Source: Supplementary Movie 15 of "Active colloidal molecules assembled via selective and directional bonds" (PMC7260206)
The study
The authors mix micrometre-sized synthetic particles with larger spheres or living cells in water, apply an AC electric field, and film how the particles interact and move. Particle size, shape, composition and field frequency are varied.

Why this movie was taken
It is part of the tests that use living cells in place of synthetic central spheres. Yeast cells (roughly spherical, 3-5 µm across; species not stated) are mixed with patchy particles called P4, each with one gold-coated lobe and one plain polymer lobe. They settle to the bottom of a chamber about 50 µm high, filled with deionised water, between two transparent electrodes. The field is perpendicular to the image plane; its frequency here is 1,500 Hz. Greyscale optical microscope view, no fluorescent markers. Text cards separate or introduce footage; a "Field On" label appears in the frames. The opening card says 3x sped up, whereas the caption says captured and played at 24 fps. No clock or scale bar is seen in the frames checked.

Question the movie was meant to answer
How do the patchy particles and yeast cells behave at this frequency, in position, orientation and motion?

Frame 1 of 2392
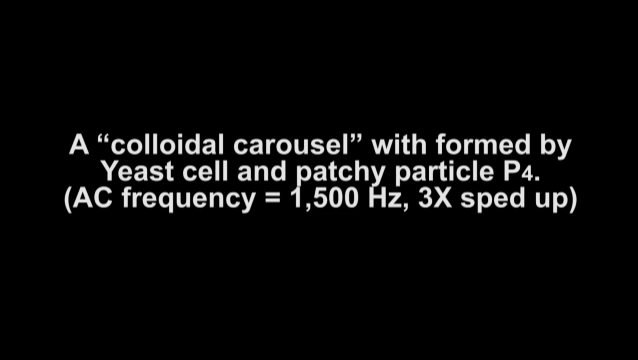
The system pairs a living but non-swimming cell with a synthetic particle, and the yeast probably serves as a passive, roughly spherical hub. In other work, a yeast cell is a conductive cytoplasm inside a thin insulating membrane, wrapped in a stiff glucan and mannoprotein wall whose charged groups hold a cloud of counterions. The wall also resists the turgor that deionised water imposes. At 1,500 Hz the membrane should largely screen the cytoplasm, so the wall, its ions and the surrounding water probably dominate the cell's polarisation. The polarised cell can then attract or repel neighbours through its dipole and drive fluid along the electrode.

The P4 particle is asymmetric: its gold lobe should polarise much more strongly than its polymer lobe, so unequal flows around the two could propel it. The test is whether a real cell, with its complex electrical surface, can replace a synthetic sphere in capturing, orienting and moving with these particles. Any motion would reflect field-driven forces and flows, since yeast has no motility machinery.

No cells or particles are visible yet, so their state is unknown. The card names a "colloidal carousel", implying circling around a cell, but this is the authors' claim, still to be checked.

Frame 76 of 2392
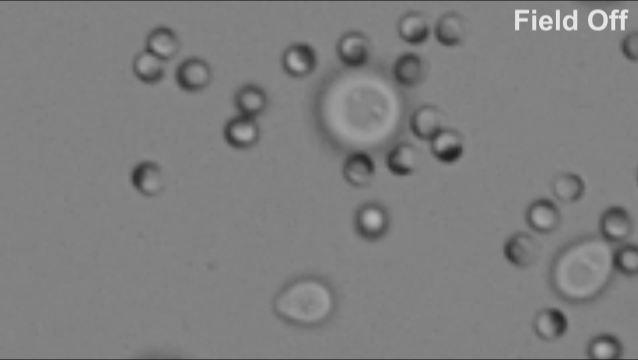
With the field off, the system is at its unpowered baseline: yeast and P4 particles share the chamber floor with no imposed dipoles or electrically driven flows, leaving gravity, thermal motion and weak surface forces. The dark lobes, probably the light-blocking gold, point in many directions, even on particles beside the same cell, so the yeast wall imposes no obvious orientation. One particle shows a bright centre in a dark ring, probably because its lobe axis is tipped toward the viewing direction.

Several particles already lie close to the large round cell and a few near one oval cell, while the other oval cell has none. Proximity alone therefore cannot count as field-driven capture; chance settling, weak adhesion or an earlier field exposure could explain it. The cells are less uniform than my first note assumed: one is round, but two are oval or tapered, perhaps through polarised growth, so they may shape the local field unequally.

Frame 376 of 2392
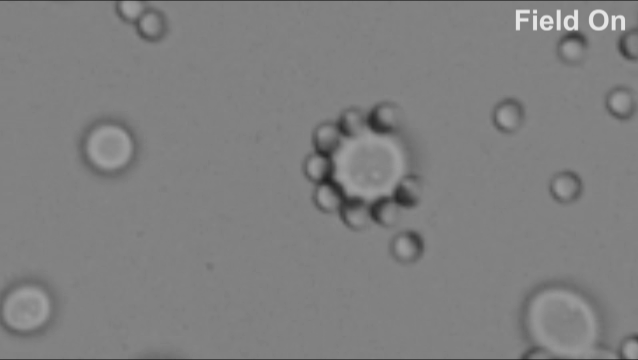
Switching on the field binds neighbouring particles to one yeast and sets cell and chain turning together. Five P4 particles are already on the wall of the large round cell in the first views with the field on. They form a curved chain that circles counterclockwise at about 3° per frame, covering nearly two turns before it stalls near frame 330. The chain then holds six, seven and finally eight particles, leaving one gap. This supports field-driven capture, which proximity alone could not. Most dark, presumably gold, faces now point toward the wall or along the chain, so orientation is no longer random.

Dipolar attraction probably holds the particles near the cell, while unequal fluid flows around their two lobes push them along its edge. The granules inside the yeast turn in the same sense at nearly the same rate, so the particles do not simply slide around a still wall: they probably drag the cell round through fluid shear or contact, since yeast has no motor of its own. The cell also wanders, perhaps pushed by the unbalanced arc or carried by flow. Other yeast hold few or no particles, so capture is not uniform.

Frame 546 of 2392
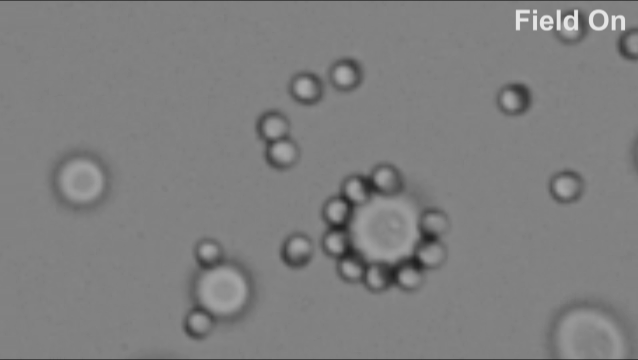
The carousel stays bound but loses its steady circling: eight P4 particles hold the yeast through most of the interval, and a ninth has joined by about frame 525. Twice early on, about half of the chain jumps along the wall while the other particles stay, so the gap flips to another side of the cell; neighbours are therefore linked only loosely. The whole chain then creeps counterclockwise by about 85° (frames 425–489) and turns back clockwise shortly afterwards. A particle lies just outside the gap before the ninth appears and may be the recruit. Gold faces still point toward the wall or their neighbours, so probably gold-side attraction holds the ring while asymmetric flows drive it. Other particles come close without forming a second layer.

The cell's granules follow both the slow creep and its reversal, again suggesting that the chain carries the yeast round when its members move together. The hub drifts, but a bare yeast nearby drifts similarly while one apparently stuck particle stays put, so shared flow may explain part of the wandering. A smaller yeast appears with just two particles, so capture remains unequal, perhaps because of size, wall charge or encounter history.

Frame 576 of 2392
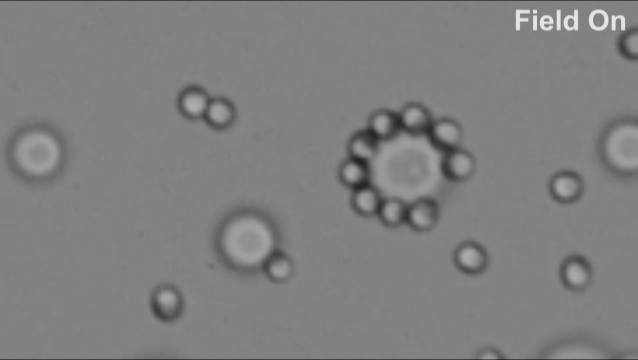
The carousel, which circled counterclockwise earlier, now moves clockwise. All nine P4 particles stay on the large yeast, and early on the chain's leading end advances steadily into the open gap at a few degrees per frame. Three particles then barely move around the wall while the other six keep going, closing that gap and opening another ahead of the slow group. The particles are therefore not locked into a rigid ring. Each is probably self-propelled by flow from its unequal lobes and linked loosely to its neighbours by dipolar forces. The yeast's bright granule also creeps clockwise but lags behind the particles, so the chain seems to drag the cell imperfectly while sliding along part of its wall.

On the smaller yeast, one particle leaves while the other creeps clockwise. A particle also touches a bare yeast briefly and departs, so contact alone does not ensure capture.

The hub moves one way and then back while the bare cell first drifts in the opposite direction, so shared flow cannot explain all of the wandering; uneven pushing by the ring probably contributes.

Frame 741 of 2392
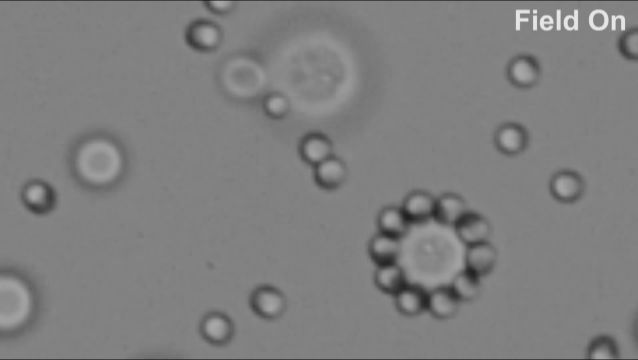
Closing the ring turns hesitant circling into a fast, sustained carousel. Nine P4 particles first shuttle around the yeast in both directions, the gap shifting and briefly splitting in two, then circle clockwise at about 6° per frame. A tenth particle, probably one lying beside the gap just beforehand, closes the ring near frame 685. Within a few frames all ten run clockwise at about 13° per frame, roughly one turn in 28 frames, and keep doing so to the end of the interval. With no gap left, every particle may be forced to lean and push the same way, so thrusts that had competed probably add up; this is an inference.

The yeast's bright granules barely follow while the ring is open, but after closure they sweep clockwise at nearly the ring's rate. The closed ring therefore appears to spin the cell, probably through fluid shear or contact at the wall. Earlier visitors touch the outside of the occupied ring but form no second layer, so access to bare wall probably limits recruitment.

The hub keeps travelling after closure while a bare yeast barely moves. A free P4 pair stays together while reorienting, showing that particles can bind without a yeast hub.

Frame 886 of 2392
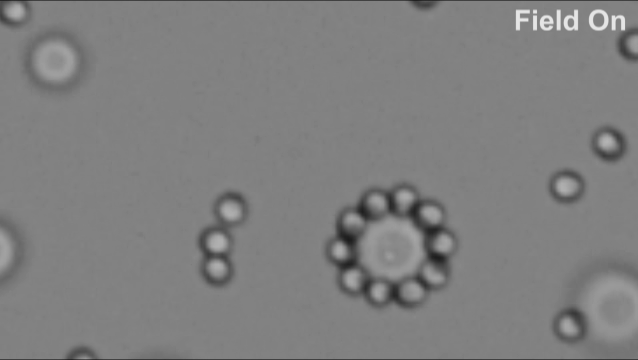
The full ring works as a true carousel: all ten P4 particles run clockwise around the yeast throughout, at about 13° per frame, or one turn in some 28 frames, with their dark, presumably gold, sides still facing mainly the wall or neighbours. The rate hardly varies, so the particles now move in step instead of in loose subgroups. Free particles come up to the outside and are soon gone, so the occupied wall again gives newcomers no lasting foothold, although an exchange with a ring member could have been missed.

Inside the cell, the bright granules circle clockwise too, at about 12° per frame. Yeast vacuoles are known to hold jiggling polyphosphate bodies, but jiggling would not produce repeated full turns in step with the ring, so the whole cell is probably being dragged round by it.

The ringed yeast reverses course and then moves sideways, only partly in step with the bare cell, which fits changing net thrust plus local flow. Away from yeast, particles form pairs and short triplets that do not all last, probably because particle–particle dipolar attraction is weak enough for propulsion to break.

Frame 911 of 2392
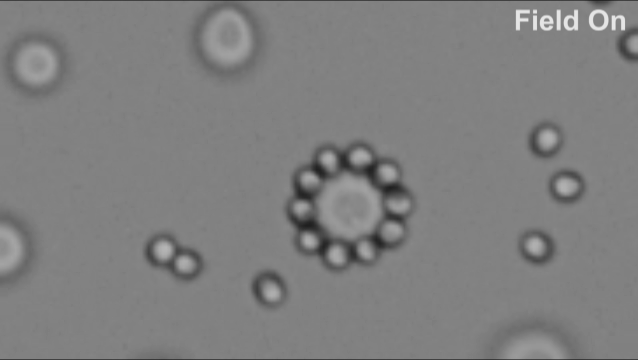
The full carousel turns its hub. The yeast's bright granule goes clockwise around the cell's centre, from below it to one side, over the top, down the other side and back below: about one full turn. The ten P4 particles circle in the same sense at nearly the same rate, about 12–13° per frame, so ring and yeast revolve almost as one body. Particles pushing along the wall probably drag the cell round through fluid shear or contact. A granule drifting in a vacuole would be unlikely to keep this pace and direction, although its distance from the centre varies a little.

All ten stay bound while the hub reverses course. A bare yeast follows only partly, consistent with shared flow plus net thrust.

Elsewhere the triplet quickly gives way to a pair and a single, and three particles gather around the smaller bare yeast and soon leave. Capture therefore still differs between cells, perhaps with size or surface charge.

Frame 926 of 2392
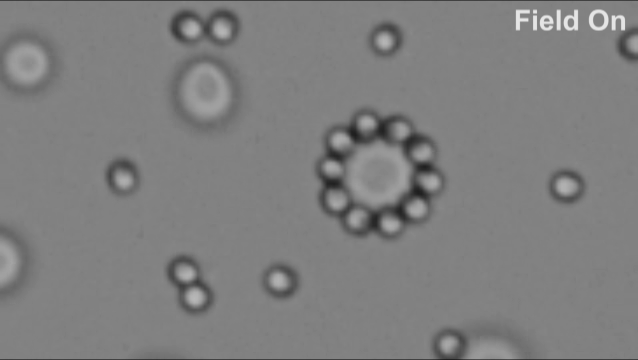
The full ring still acts as one bound, spinning body: all ten P4 particles stay on the yeast and keep circling clockwise at roughly 9–12° per frame, a little slower than before. The hub's granules are faint here, but what can be followed still turns clockwise, apparently slower than the ring, so the particles may be slipping somewhat along the wall.

Shared flow cannot be the whole cause of the assembly's travel. The ringed cell moves one way and then turns sideways, whereas the nearby oval bare yeast drifts steadily in nearly the opposite direction, so uneven particle thrust or very local flow probably moves it.

What seems to be one free particle swims in, skirts the occupied ring and leaves, again consistent with the outer faces offering only weak attraction. A bound pair without yeast keeps reorienting, clockwise at least late on, so P4 asymmetry may produce turning without a cell.

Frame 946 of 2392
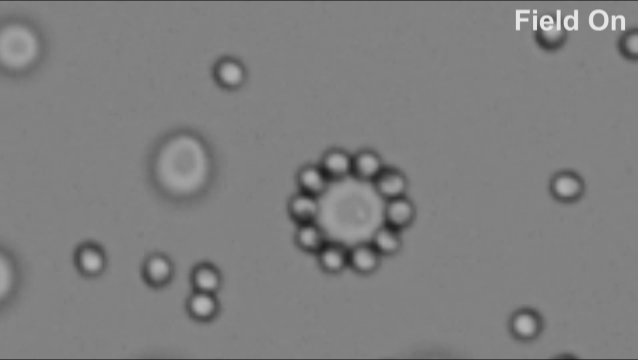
The carousel keeps spinning clockwise while its path bends: all ten P4 particles remain around the wall and circle at about 12° per frame, and an eleventh touches from outside midway without staying. The hub's granules turn the same way at perhaps two-thirds of that rate, so the drag of ring on cell still looks imperfect.

At first the ringed cell and the nearby oval bare yeast travel the same way. The ringed cell then swerves sideways while the oval keeps going, so uneven particle thrust may redirect the assembly. Another bare yeast creeps in the opposite direction, so one bare cell is a poorer gauge of shared flow than I treated it; local flows probably differ from cell to cell.

A particle briefly contacts the oval yeast and leaves, again showing that touching is not capture. One free pair splits while another survives repeated reorientation, consistent with weak, reversible attraction.

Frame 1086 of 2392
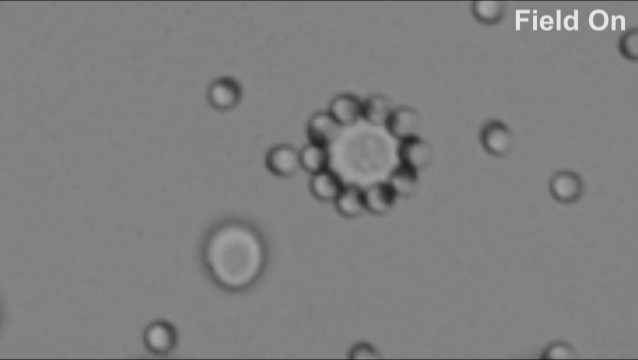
The carousel keeps its ten P4 particles circling clockwise at about 12–13° per frame, and the yeast's granules turn with them at about 10° per frame. Particles touch the ring's outer side at several moments, including one flank late on and another, further clockwise, at the end. Between those two contacts the outer side is empty, so these are separate brief touches and not one visitor being dragged along, and the occupied wall still keeps nobody extra. Ring members still point gold mainly toward the wall or neighbours.

The oval bare yeast curves around, and its long axis turns steadily by a little more than half a circle counterclockwise. Local flow or field torque can therefore probably rotate a cell without a ring. It turns about seven times more slowly than the ringed hub, and in the opposite sense, so the hub's fast spin is better explained by its particles than by anything shared by all yeast.

The fainter particles stay on the same side of the assembly while its members circle past, so faintness reports uneven height or focus.

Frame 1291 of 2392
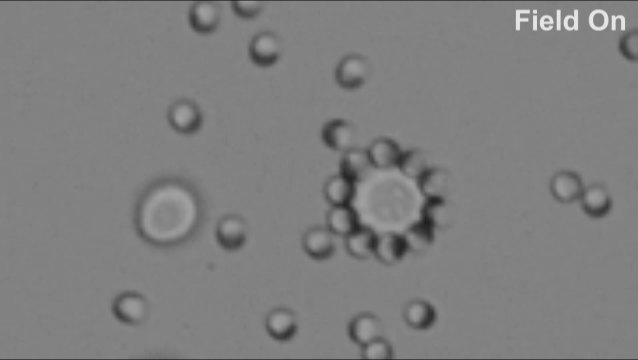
The closed carousel holds its ten P4 particles and circles clockwise throughout while outer visitors come and go. It runs at about 13° per frame, slows to about 9° per frame around frames 1161–1200 and then recovers, with the yeast's granules keeping the same sense and a similar or somewhat slower pace. The visitor from my last note is absent soon after, another touches a different flank midway and is also lost, and two touch at the end as free particles become more numerous. Away from cells, an apparently stuck particle gains a partner, loses it, then gains one on another side, again showing reversible binding.

The ringed hub barely moves at first, then swings sideways, back and obliquely. A probably single tapered bare yeast travels much farther, blunt end leading even as its course turns. Uneven electrically driven flow around an asymmetric cell may propel it, although background flow could align it. Bare yeasts are thus not the passive flow gauges I assumed, so the ring need not be the only cause of the hub's travel, though it remains the likely cause of its spin.

Another yeast passes with only two particles beside it, so occupancy remains unequal.

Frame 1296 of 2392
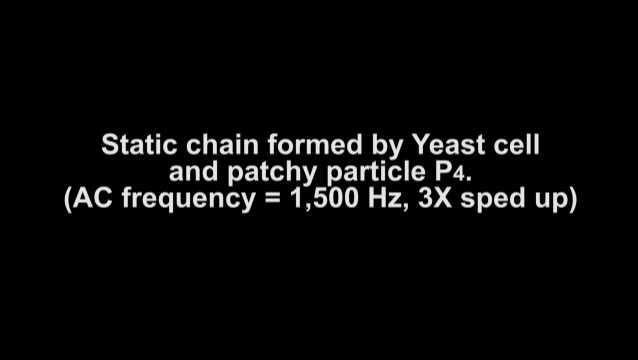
The carousel footage ends with the yeast still holding all ten P4 particles. Both outer visitors and the partner of the nearby free pair are gone, in line with weak, reversible contact beyond the wall; free particles swim fast enough to leave within a few frames.

The last view suggests a shared handedness around the ring. Most dark, presumably gold, lobes tilt inward and toward the counterclockwise neighbour, so the clockwise circling leaves gold trailing and polymer leading. Thrusts aligned this way around the wall would add up to circulation, which sharpens my looser description of gold facing "the wall or neighbours".

The card now announces a static chain of yeast and P4 at the same 1,500 Hz. If this claim holds, frequency alone does not decide whether a bound assembly circles. Opposed particle orientations could cancel thrust, or the cells could differ in size or surface charge, or particles could stick to the floor. No chain is visible yet, so orientation is the first thing to check.

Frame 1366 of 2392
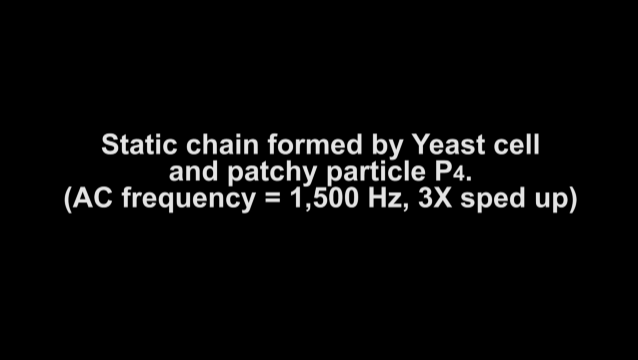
The yeast and P4 particles cannot be followed here: the title card stays up throughout, so this interval neither supports nor weakens the claim of a static chain at 1,500 Hz. Nor does it show whether the next footage follows the same cells, since the carousel's ten-particle ring was last seen before the card.

The card's wording leaves open what "static" means. The bound particles might stop moving around the yeast wall while the whole assembly still drifts, or the assembly might be fixed in place. The first would probably point to particle thrusts that cancel or press into the wall, the second to adhesion between the yeast wall or particles and the electrode. A loose particle or bare yeast still moving nearby would show that the field is active, and the gold-lobe directions could then be compared with the shared tilt I suggested for the carousel.

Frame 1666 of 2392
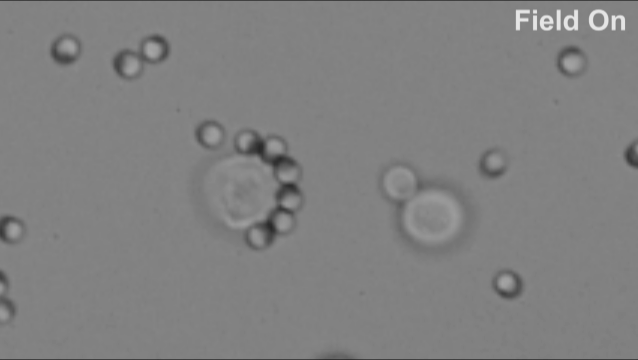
The yeast and its P4 chain turn as one body, so "static" means static relative to the wall. The footage starts with the field off and about ten P4 particles lying around an angular yeast. Once the field comes on they scatter within a few frames, leaving one on the wall, so early proximity does not lead to capture. The cell then gathers two, three, five and finally six particles.

A bright corner on the yeast serves as a natural wall marker. Corner and chain turn clockwise together at about 2–6° per frame, completing some two and a half turns, and keep the same angle to each other throughout. The cell already turns with a single particle attached, so one self-propelled particle may be enough to spin it. The assembly also travels, which argues against adhesion to the electrode; binding to the wall remains possible. Late on, the two end particles turn their dark, presumably gold, lobes inward along the chain from opposite sides, so their thrusts may partly cancel, but something still drives steady rotation.

Rounder yeasts, including one bearing a bud, hold few or no particles. The angular cell is duller and more irregular inside than these even with the field off, which hints at damage that might alter its polarisation, but this is a guess.

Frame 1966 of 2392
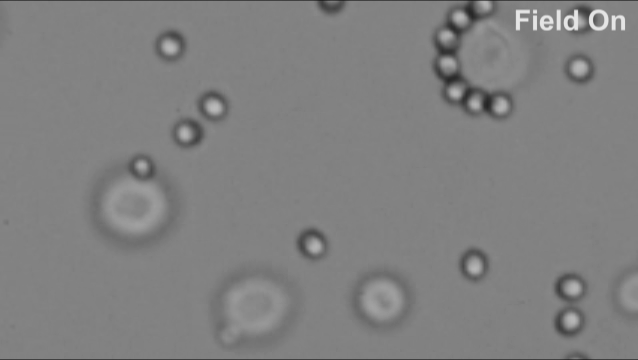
Recruiting a seventh particle reverses the assembly's rotation. A free P4 joins the counterclockwise end of the chain at the start of the interval, and yeast and chain switch at once from clockwise to counterclockwise. They then turn about three times round at roughly 4–5° per frame, with a brief slowing near frame 1880. All seven stay bound and the open side never closes. The yeast's bright corner stays beside the chain's clockwise end through all of this, so the particles turn with the wall and do not slide along it.

Because adding one particle flips the direction, the chain's summed thrust probably sets the cell's spin, and a single differently oriented member can tip the balance. Midway the arc looks nearly mirror-symmetric: on both flanks the dark, presumably gold, lobes point along the chain toward its middle particle. Thrusts along the wall would then largely oppose each other, leaving a small difference to turn the whole assembly.

The assembly repeatedly changes course while a budded yeast drifts mainly one way, so common flow alone cannot explain its path; leftover thrust probably contributes. Particles outside the arc do not stay. The budded yeast and a rounder one carry only one or two particles, so capture remains cell-specific.

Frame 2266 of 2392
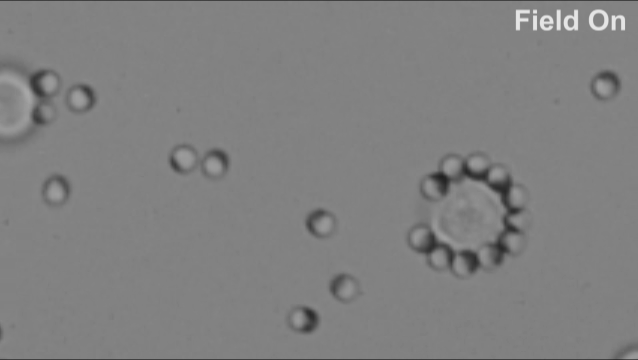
The arc keeps recruiting, and its rotation changes as particles join. An eighth P4 arrives early and the turning stops; a ninth settles at the clockwise end near frame 2001 and yeast and chain then turn clockwise at about 4° per frame for some two turns. A tenth joins without changing the sense, but an eleventh near frame 2187 is followed at once by counterclockwise turning at about 2–3° per frame. Reversal thus repeatedly follows recruitment, which fits a balance of individual thrusts in which each new particle may tip the sum either way. A gap about one particle wide remains, and particles touching the outside do not stay, so bare wall again seems to decide who is kept.

The yeast's bright corner turns with the chain through both senses, so chain and wall still move as one body. The end particles point their dark, presumably gold, lobes inward along the chain, so opposing thrusts probably persist. With eleven particles this arc still does not run as the ten-particle carousel did, suggesting that crowding alone does not decide whether particles circulate fast.

Another yeast carries only one to three particles, at shifting wall positions, indicating weaker binding there.

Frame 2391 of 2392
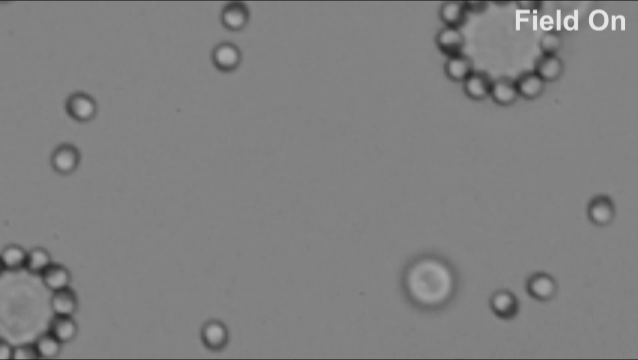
The arc closes into a full ring, and closure nearly halts it instead of launching a carousel. A twelfth P4 particle fills the last gap by about frame 2277, and the counterclockwise turning falls from about 2–3° per frame to a clockwise creep of about 0.5° per frame. Late on the ring turns counterclockwise again, still only at about 2° per frame. The yeast's bright corner moves with the particles, so they remain fixed relative to the wall. The ten-particle carousel ran at about 13° per frame after closing, so filling the wall is not sufficient; here dark, presumably gold, lobes lack a clear shared tilt, and thrusts pointing different ways probably jam the ring.

A second, larger yeast enters with a nearly complete ring, so dense capture is not peculiar to the angular cell. Both ringed yeasts look flatter and greyer than a small round cell and a budded cell, which are haloed and bare even with particles nearby. This does not mark all captured cells, since the carousel's yeast was as bright as bare ones.

The ringed and round cells first travel the same way, consistent with shared flow; then the round cell nearly stops while the twelve-particle ring continues and swerves, pointing to uneven thrust or local flow.

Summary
Yeast acts as a non-motile hub. The AC field probably polarises its wall, counterions and surrounding water, attracting P4 particles by dipolar forces, while unequal flows around each particle's lobes propel it. Times assume 24 fps playback; the 3x card makes real durations uncertain. With the field off (frame 76, ~3 s), particles had no common orientation. With it on, five held one yeast at once and the chain circled counterclockwise at about 3° per frame until ~330 (14 s). It grew to eight by 376 (~16 s) and nine by 546 (~23 s), hesitated, and turned clockwise. A tenth particle closed the ring near 685 (~29 s); it then ran clockwise at about 13° per frame, roughly one turn every 1.2 s of playback, to the end of the clip at 1293 (54 s). The cell's granules turned with it.

In the second clip, switching on the field first scattered the neighbours of an angular yeast, which then gathered six particles by 1666 (~69 s), seven by 1966 (~82 s), eleven by 2266 (~94 s) and twelve by 2391 (~100 s). Chain and cell wall turned together.

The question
Position is clear: particles form a single layer against certain yeasts, while pairs and outer contacts are reversible. Orientation is partly answered: dark, presumably gold, lobes face the wall or neighbours, with a weak shared tilt in the carousel that leaves gold trailing (1293), and opposed lobes in the static chain (1966).

Motion is clear. Both open chains turn at a few degrees per frame and carry their yeast round. Closure separates them: the ten-particle ring accelerates to about 13° per frame, whereas the twelve-particle ring nearly stops (about 0.5°, later 2° per frame). Alignment probably decides this, as the authors' caption also proposes, but it was not tested here. Thus 1,500 Hz alone does not set the outcome. At 800 Hz (Supplementary Movie 14), a filled yeast ring turns at under about 1° per frame.

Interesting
The static assembly reversed rotation as particles joined: clockwise to counterclockwise at 1669, back near 2001, and again near 2190. A single recruit may tip the balance of thrusts. I am fairly sure of the timing, unsure of the cause. Track each lobe's angle and remove single particles.

The yeast spins with its particles, even with one attached (1393–1461). Shear, contact or adhesion could transmit the drive. Label wall and bud scars, then switch the field off to test for adhesion.

The angular yeast was duller than bare cells even with the field off, but the carousel's yeast was as bright as they were, so dullness does not predict capture. Damage remains possible. In other work dead yeast had a higher refractive index [PMC9325748], so dullness is not simple evidence of death. Stain with propidium iodide and compare live with heat-killed cells.

Bare yeasts also moved: one oval cell slowly turned more than half a circle counterclockwise beside the clockwise carousel (946–1089), and a tapered one travelled blunt end first (by 1291). Cell asymmetry or the carousel's flow may explain this; confidence is low. Use tracer beads, field on and off.

